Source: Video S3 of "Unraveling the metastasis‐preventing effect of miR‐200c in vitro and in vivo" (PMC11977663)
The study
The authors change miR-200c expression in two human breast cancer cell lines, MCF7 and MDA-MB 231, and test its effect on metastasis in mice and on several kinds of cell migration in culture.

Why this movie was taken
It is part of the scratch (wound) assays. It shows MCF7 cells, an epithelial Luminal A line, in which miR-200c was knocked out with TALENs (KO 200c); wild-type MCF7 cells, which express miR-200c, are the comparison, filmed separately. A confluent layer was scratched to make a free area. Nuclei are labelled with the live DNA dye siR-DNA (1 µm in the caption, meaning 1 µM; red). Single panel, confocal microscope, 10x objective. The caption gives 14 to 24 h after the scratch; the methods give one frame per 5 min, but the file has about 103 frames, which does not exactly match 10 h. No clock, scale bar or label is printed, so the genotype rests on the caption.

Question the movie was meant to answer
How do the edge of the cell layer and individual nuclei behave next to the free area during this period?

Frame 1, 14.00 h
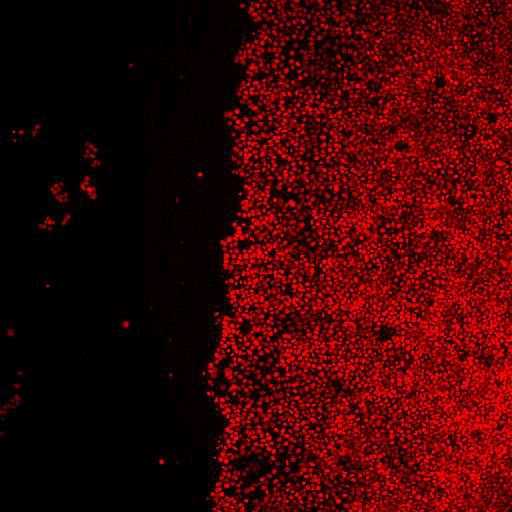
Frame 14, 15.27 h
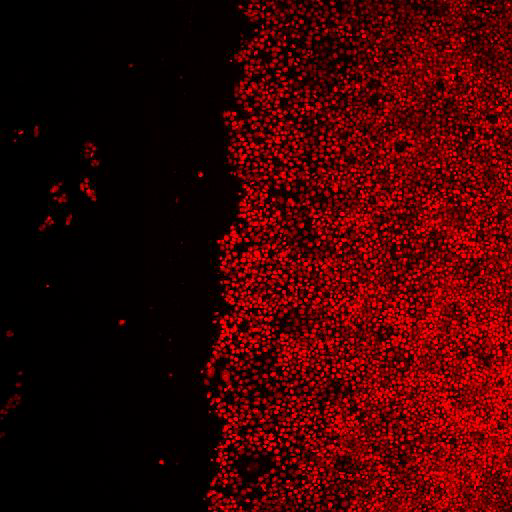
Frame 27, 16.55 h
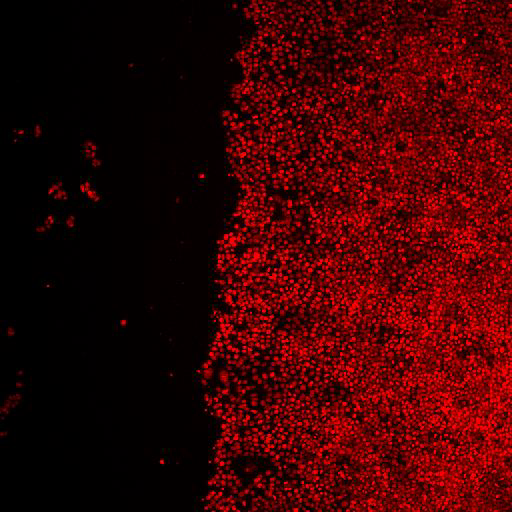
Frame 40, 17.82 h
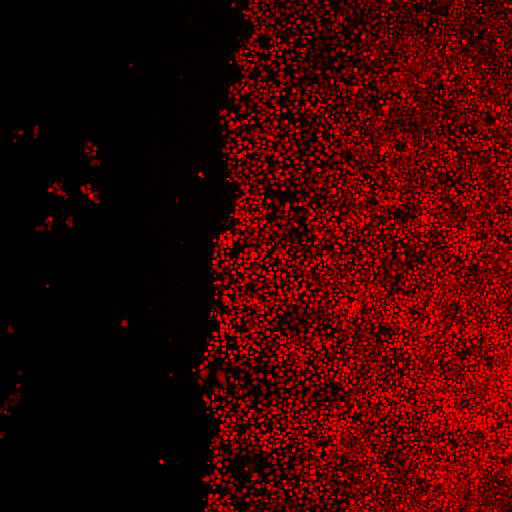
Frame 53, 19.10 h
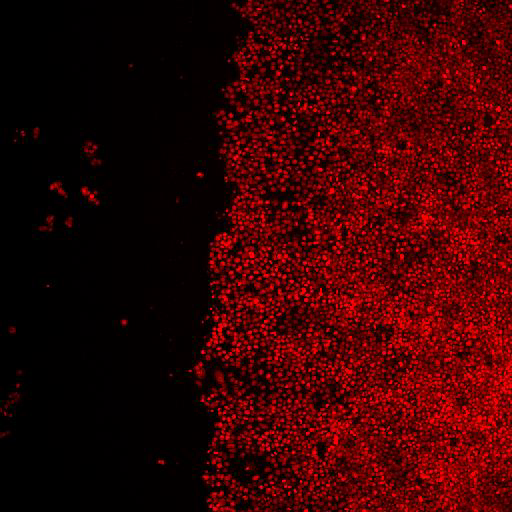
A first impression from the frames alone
Outward movement reaches deep, and its gradient seems to flatten as the front slows. In the early and middle intervals, cells about 16 nuclear diameters behind the front move a little over half to two thirds as far as the front. By 21.65-22.92 h the front has slowed and those cells move nearly as far. The front may thus stop stretching the layer behind it, or rear cells may keep crawling or be pushed by crowding after the front stalls. My earlier comparison found that wild-type movement had almost died out about 20 diameters in, so the range of coupling may be what miR-200c loss changes. Higher filamin A in earlier knockout clones is a possible but untested link.

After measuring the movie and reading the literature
Knockout sheet moves outward much deeper behind edge
In the one filmed field of MCF7 cells lacking miR-200c, cells drift toward the scratch 25 or more nuclear widths behind the edge, whereas in both of two wild-type fields this drift dies out within roughly 15; why they differ is untested, and the late flattening of the gradient is brief and uneven.

Only one knockout field exists in these files, against two wild-type fields, and no density-matched, rescue, filamin A or traction test can be run. The cause of any difference is therefore untested.

A scratched sheet can advance as a thin crawling margin or as a deep zone moving together. The first reader saw deep movement in the knockout, with a gradient that flattens late as the front slows.

The deep movement is real. Particle image velocimetry, checked against an imposed flow, shows knockout cells about 16 nuclei behind the edge moving at 0.66 of front speed early and 0.62 in mid movie. At that depth 8 of 8 knockout row blocks outpace the fastest of 8 blocks in wild-type S1 in every interval, though only narrowly in the last. Nucleus tracking agrees. Speed halves at 130-150 px in the knockout and at 70 px in both wild-type fields, which are different fields.

The flattening is seen where the reader placed it, but it is weak. The late ratio is 0.92, with an interval (0.67-1.24) overlapping earlier values, and 2 of 8 row blocks go the other way. The front-to-rear difference also falls in wild-type S1, in 7 of 8 blocks. S4 is the same knockout field and runs longer: there the ratio reaches 0.79 and returns to 0.55 as the rear slows. A passing wave or swirl fits better than lasting crowding; propagation was not demonstrated.

What might the depth mean? Sideways motion deep in the knockout is also greater, 1.7 to 3 times by velocimetry but only about 1.5 times by nucleus tracking. A generally less jammed sheet is the simplest reading; stronger coupling is not separated from it. Filamin A is linked to miR-200c in earlier work and is untested here. Against a genetic cause, wild-type S1 is somewhat denser deep in the sheet, MCF7 cells stack on scratching, and the paper's own random-walk data show no knockout speed advantage at high confluence.

The paper does not report this. Fig. S3, which shows this experiment, finds only the number of entering cells significant for MCF7; front-versus-bulk analysis is for MDA-MB 231. The nearest opened work shows Met signalling changing waves of movement behind wounds; density-set speed and backward waves are also known. What is left as new is a depth profile in one miR-200c-knockout MCF7 field, about twice that of two wild-type fields. It merits replication at matched density with miR-200c restored.

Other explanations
1. Culture or scratch difference (density, stacking, damage). For: legend of Fig. S3 says MCF7 stack on scratching and roll out slowly; S1 brighter, more saturated, uneven edge and somewhat denser deep in. Against: two separate wild-type fields agree; margin density within about 10% of S1. Not excludable; about 35%.

2. Longer-range coupling, e.g. through filamin A. For: longer velocity correlation, deep outward bias; filamin A linked to miR-200c in the same laboratory's lines. Against: sideways mobility rises too; no junction, force or filamin data. About 15% as a distinct main cause. Untested.

3. Crowding pushes rear cells after the front stalls (flattening only). For: rear equals front at frames 82-98. Against: the front does not stall; rear slows afterwards (S4 98-114). Nuclear counts fall at every depth, but partly by dimming, so they are not decisive. About 10%.

4. Travelling velocity wave or swirl (flattening only). For: brief and patchy, 6 of 8 blocks; such waves are known. Against: less than one cycle seen, no backward propagation demonstrated. About 50%.

5. Stationary bright background hiding wild-type motion. For: S1 image stays correlated longer (0.42 against 0.08 at 40 frames, 80-140 px), as would also follow from slower cells. Against: nucleus tracking in S1 and PIV on background-subtracted S2 give the same short range. About 5%.

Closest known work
Nearest, opened: PMC4109844 (passages). Mammary tumour DA3 and MDCK wounds show backward waves of coordination, and HGF/Met adds waves of speed, stretching and directionality. Same: how deep movement reaches behind a wound changes with cell signalling. Differs: Met, not miR-200c; other cells.
PMC11977663 (source, opened): same movies; front/bulk split in MDA-MB 231 only.
PMC6867627 (opened, passages): miR-200c lowers motility in 1D lanes and filamin A; no sheet depth profile in passages read.
PMC5990758 (opened, passages): MDCK speed set by density, not distance to the front; backward waves. Supports density as a rival.
PMC4831833 (opened, passages): MCF7 PIV, fastest at edges, late slowing; no miR-200c.
PMC9577106 (opened, passages): compression unjams 4T1 and arrests MCF10A in wounds.
PMC7591531, PMC7542457: abstract openings only.
Left as new: a measured depth profile in one miR-200c-knockout MCF7 sheet, about twice that of two wild-type fields.

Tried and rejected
Jitter correction from debris: rejected, four of five boxes held moving or badly fitted objects. Segmented edge as front measure: used with caution. S4 as a replicate: rejected, same field; used to check overlay masking and extend time. S2 as the same field as S1: rejected, correlation 0.01. Stationary background as cause of the short wt range: not supported. Fall in front-rear difference as a KO-specific effect: rejected, S1 shows a similar fall. Nuclear counts as evidence of stretching: not used, dimming lowers detection.

